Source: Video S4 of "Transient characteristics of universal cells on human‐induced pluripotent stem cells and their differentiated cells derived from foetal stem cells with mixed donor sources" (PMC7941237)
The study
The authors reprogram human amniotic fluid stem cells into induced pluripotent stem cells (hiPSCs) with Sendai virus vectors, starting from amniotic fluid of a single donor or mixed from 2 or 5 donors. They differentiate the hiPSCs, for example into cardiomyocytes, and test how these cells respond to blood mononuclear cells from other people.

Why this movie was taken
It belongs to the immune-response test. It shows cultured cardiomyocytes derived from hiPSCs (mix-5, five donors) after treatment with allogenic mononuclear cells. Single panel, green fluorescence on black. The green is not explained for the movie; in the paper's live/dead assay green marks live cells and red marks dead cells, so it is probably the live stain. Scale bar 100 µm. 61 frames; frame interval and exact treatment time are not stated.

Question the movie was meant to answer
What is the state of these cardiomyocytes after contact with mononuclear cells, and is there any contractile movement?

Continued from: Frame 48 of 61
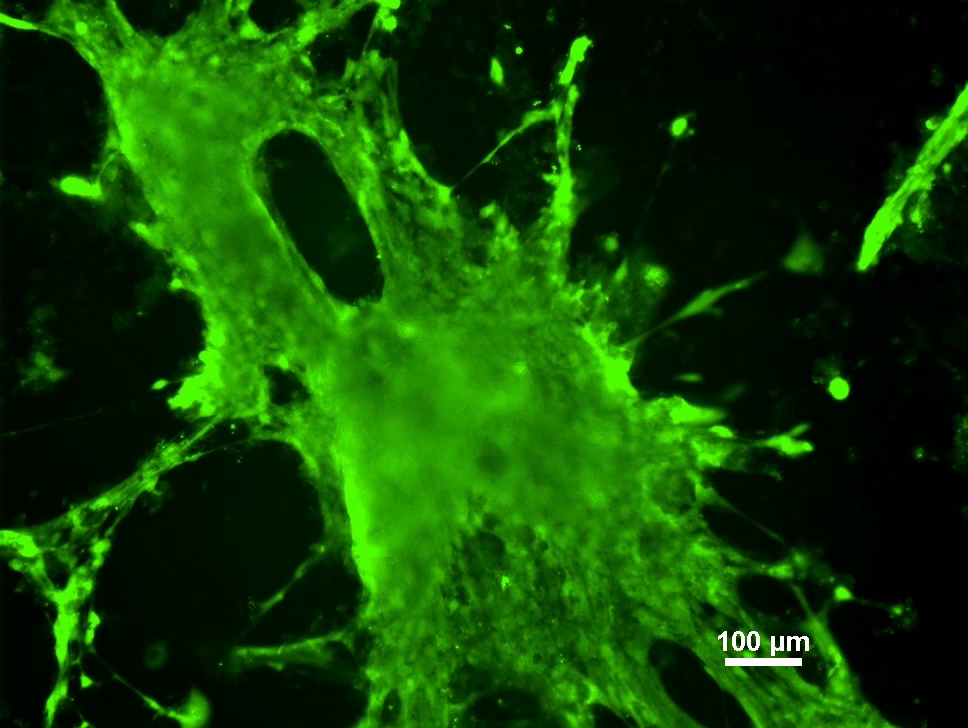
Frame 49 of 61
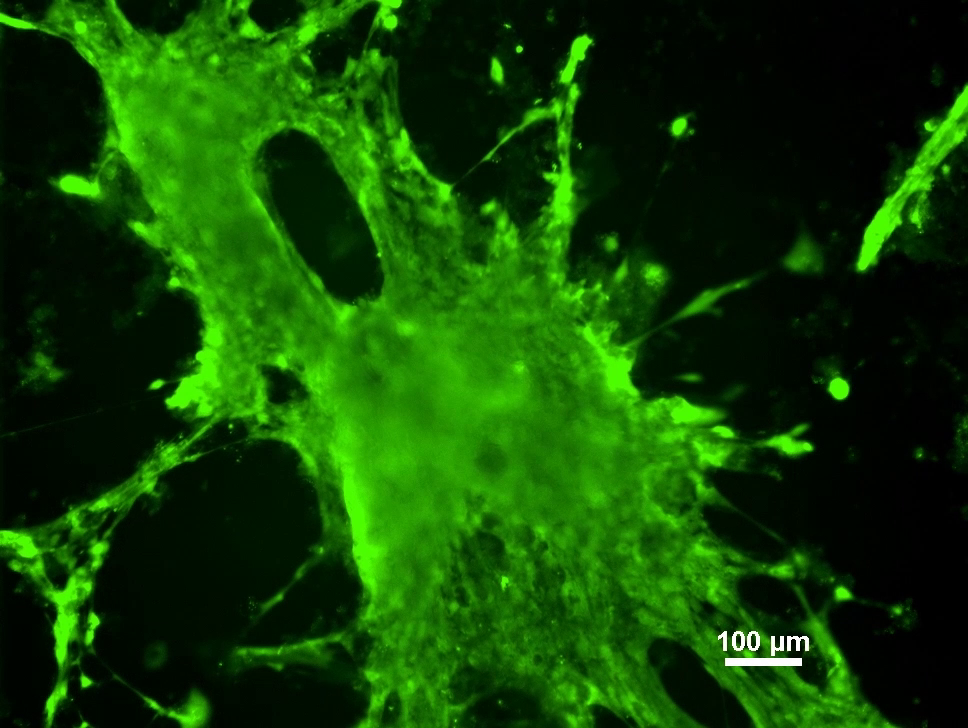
The cardiomyocyte sheet relaxes from its sixth beat. Within one frame the ragged cell cluster and the forked strands slide roughly 3 µm back outward, and the thick mass returns with them, its near side by nearly 3 µm. The detached bodies stay in place. The cluster had been pulled in about 1.5 µm further than the tissue on the inner side of the small gap, and that difference now disappears, so the tissue between them is lengthening rather than sliding as a block.

Most of the recorded shortening is recovered in one step, as in the fourth beat. With so few frames per beat, the one- and two-frame returns seen so far probably reflect when each beat was sampled, not a change in relaxation speed. Prompt recoil still fits effective calcium removal and cross-bridge release, although neither is imaged. The sixth return shows no visible contracture, cell detachment or abrupt signal loss, so these cells still both shorten and relax after mononuclear cell contact.

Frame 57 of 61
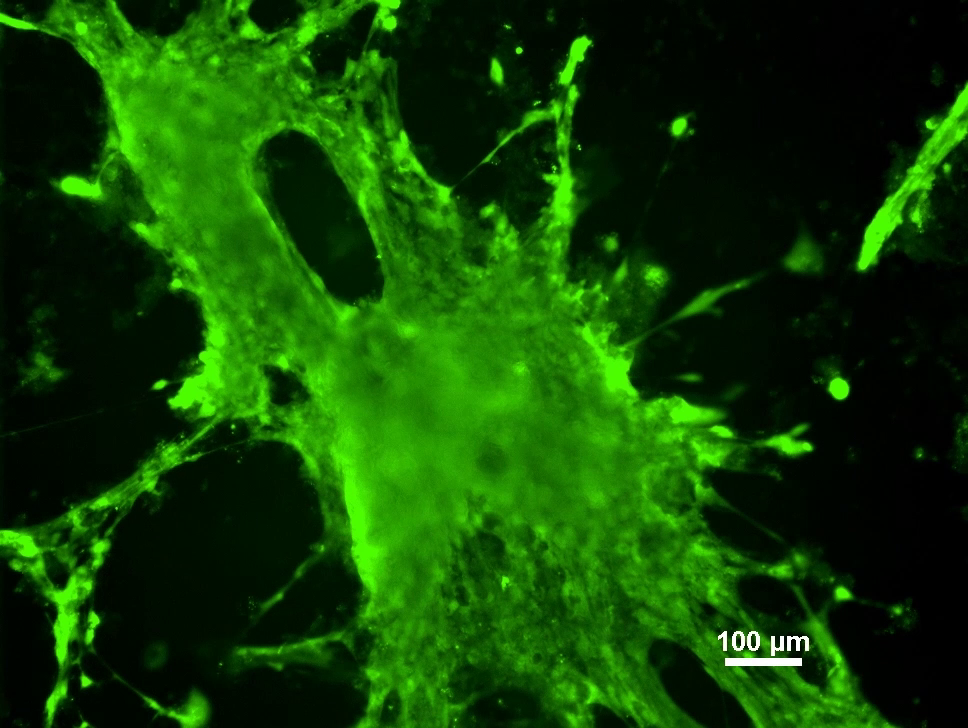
The cardiomyocyte sheet rests after its sixth beat and then contracts a seventh time. It stays near its relaxed length through frame 55 and begins to move in frame 56. By frame 57 the ragged cell cluster and the forked strands have moved roughly 5 µm toward the thick mass and the spiky border about 3 µm, while the detached bodies hold still.

The latest interval is about 9.2 frames, close to the first ones, and the seven beats average about 8.7 frames with no skipped beat. The variation between beats therefore shows no trend toward slowing. The mass shrinks by about 3% in area, as in the first beat, and the repeated paths suggest that excitation still spreads reliably through the same coupled cells.

One caution: hiPSC-derived cardiomyocytes commonly beat within seconds of one another, so the whole movie is probably short. Killing by NK cells can take much longer, for example 145 minutes in one imaged lymphoma target (PMC5735063), so the lack of visible cell loss says little about slower immune damage. The stronger evidence is that these cells still beat after mononuclear cell contact.

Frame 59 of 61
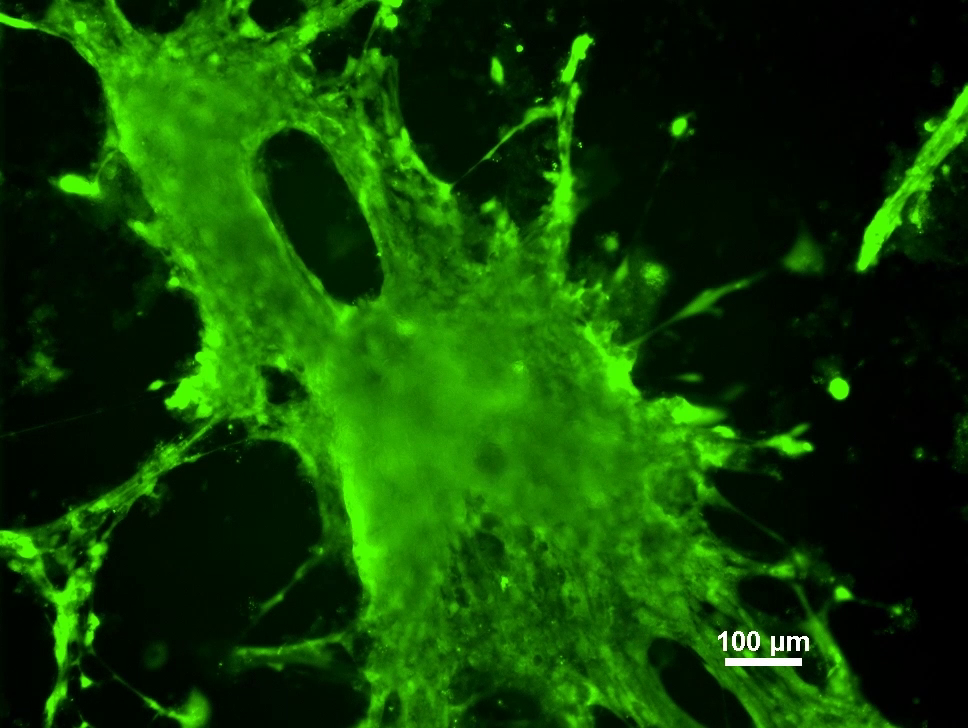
The cardiomyocyte sheet relaxes from its seventh beat. The ragged cell cluster slides back outward by about 3 µm by frame 58 and by a little over 1 µm more by frame 59, while the detached bodies stay in place. The thick mass leads once more: at frame 58 its near side has recovered nearly three-quarters of its shift, whereas the spiky border and the strands have recovered only about half or less. A large early recoil and a smaller remainder would fit stretched strands and titin pulling the cells back as cross-bridges release, though two frames cannot define the relaxation curve.

The sheet again reaches about the same resting shape, so incomplete relaxation is not visibly building up from beat to beat. In cardiomyocytes generally, that requires ATP for both SERCA and cross-bridge detachment, so the repeated return is indirect evidence that energy supply and calcium handling still work after mononuclear cell contact. It does not show that immune cells left the tissue unharmed: without an untreated control or a dead-cell channel, partial loss of force or cells cannot be judged.

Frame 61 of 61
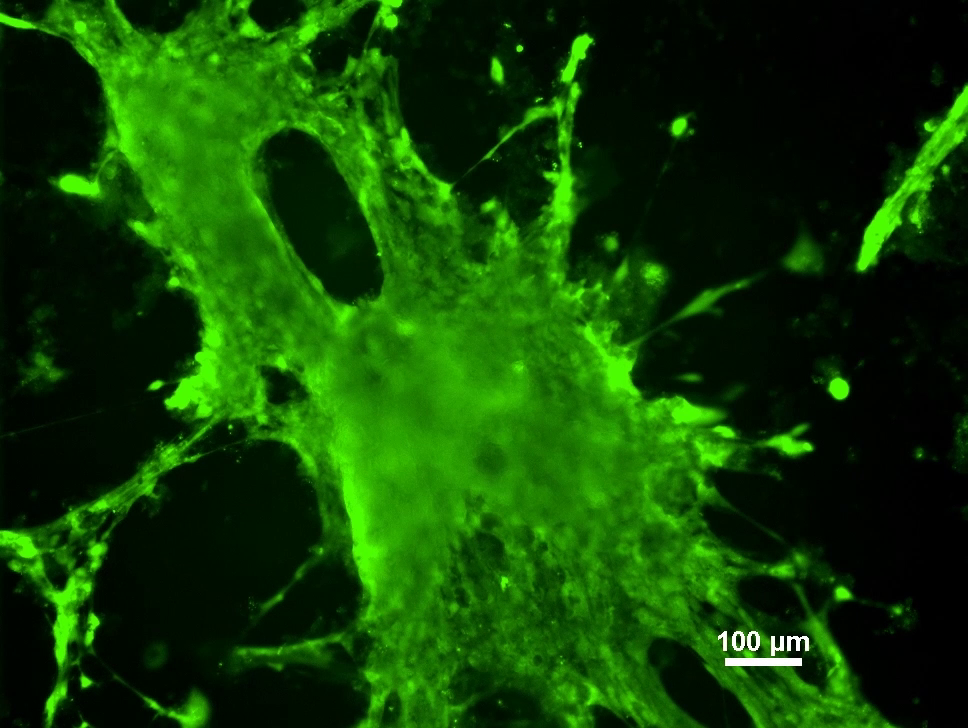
The cardiomyocyte sheet is in the rest between beats as the movie ends. The ragged cell cluster, the rim of the small gap beside it and the anchored strands stay at their relaxed positions through frames 60 and 61, with hardly any residual shortening. Quiet is expected here: with intervals of about seven to nine and a half frames, an eighth beat would peak between about frames 65 and 67, so this stillness is not a sign of arrest. During such a pause the cells probably keep cytosolic calcium low while pacemaker-like cells drift toward threshold.

Over the whole movie, seven pull-and-return cycles show that the tissue still contracts repeatedly after mononuclear cell contact, and it keeps its attachments. Its probable live stain has faded by about 9%, smoothly and across the whole tissue. That is probably photobleaching, since killing would empty individual cells in patches. The movie cannot say whether the immune cells reduced beat strength or rate, or killed some cells earlier, because there is no untreated comparison in it and no dead-cell channel.

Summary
These hiPSC-derived cardiomyocytes work as one mechanically joined, anchored tissue. In cardiomyocytes generally, excitation spreads through gap junctions, calcium release drives sarcomere shortening, and calcium reuptake with elastic recoil restores length. The movie shows only the mechanical result. Seven contractions peak near frames 5, 14, 23, 30–31, 38–39, 48 and 57. Intervals are about 9.2, 9.0, 7.3, 8.0, 9.4 and 9.2 frames (mean 8.7), so the fourth and fifth beats come early. In each beat the margins converge on the thick mass: the ragged cell cluster and the forked strands by roughly 4–5 µm, the opposite spiky border by about 3 µm. The mass itself shrinks in area by about 3%, equally in all seven beats, then relaxes within about two frames, ahead of the strands. A separate band of cells is pulled the other way, toward tissue outside the view, in step to within a fraction of a frame. Detached bodies stay still, so the tissue itself is deforming. No cell visibly detaches. The probable live stain fades smoothly by about 9%, most likely photobleaching, and does not flash with the beats, so it is not reporting calcium. Real time and beat rate are unknown because the frame interval is not given.

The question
The movie answers the movement part clearly: these cardiomyocytes contract and relax repeatedly after mononuclear cell contact. Frames 14–16 and 23–25 show contraction and return, frames 38–40 the fifth beat, and frames 56–59 the seventh.

It answers the state of the cells only partly. The tissue stays attached and is probably viable, if the signal is a live stain; beating independently shows that at least some cardiomyocytes are alive. The untreated mix-5 companion movie also shows repeated beating, but in bright field, at another scale and without a stated frame interval, so strength and rate cannot be compared. Earlier death cannot be judged without a dead-cell channel. The movie is also probably too short to reveal slow immune killing.

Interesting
1. The thick mass shortens most while the strands move with it and relax later. Active mass with towed, elastic strands is my first guess; later excitation of the strands is the alternative. The order is fairly certain, its cause is not. In another study, spontaneously beating hiPSC-cardiomyocyte sheets also began relaxing at the centre, while contraction started at several sites although excitation spread from one region (PMC7511828), so motion alone cannot locate the pacemaker. Traction force mapping with calcium imaging and troponin staining would separate these.

2. The rhythm continues but is not clockwork: two early beats interrupt intervals of about nine frames without any loss of strength. Dropped frames are unlikely, because the steady fading shows no matching step, but they are not fully excluded. Drifting spontaneous pacing is more likely. Longer voltage or calcium recording would show it; ivabradine, which altered beat rate variability in stem-cell-derived cardiomyocytes (PMC6773847), could test the pacing current.

3. Several small compact bodies lie around the tissue, but none can be identified as a mononuclear cell, and the detached bodies followed do not move. Mononuclear cells may be unstained, washed away, out of focus or hidden on the bright mass, so contact at this moment is unproven. My confidence is low. Separately labelled mononuclear cells, followed for hours with a death dye, would show contact and any killing.

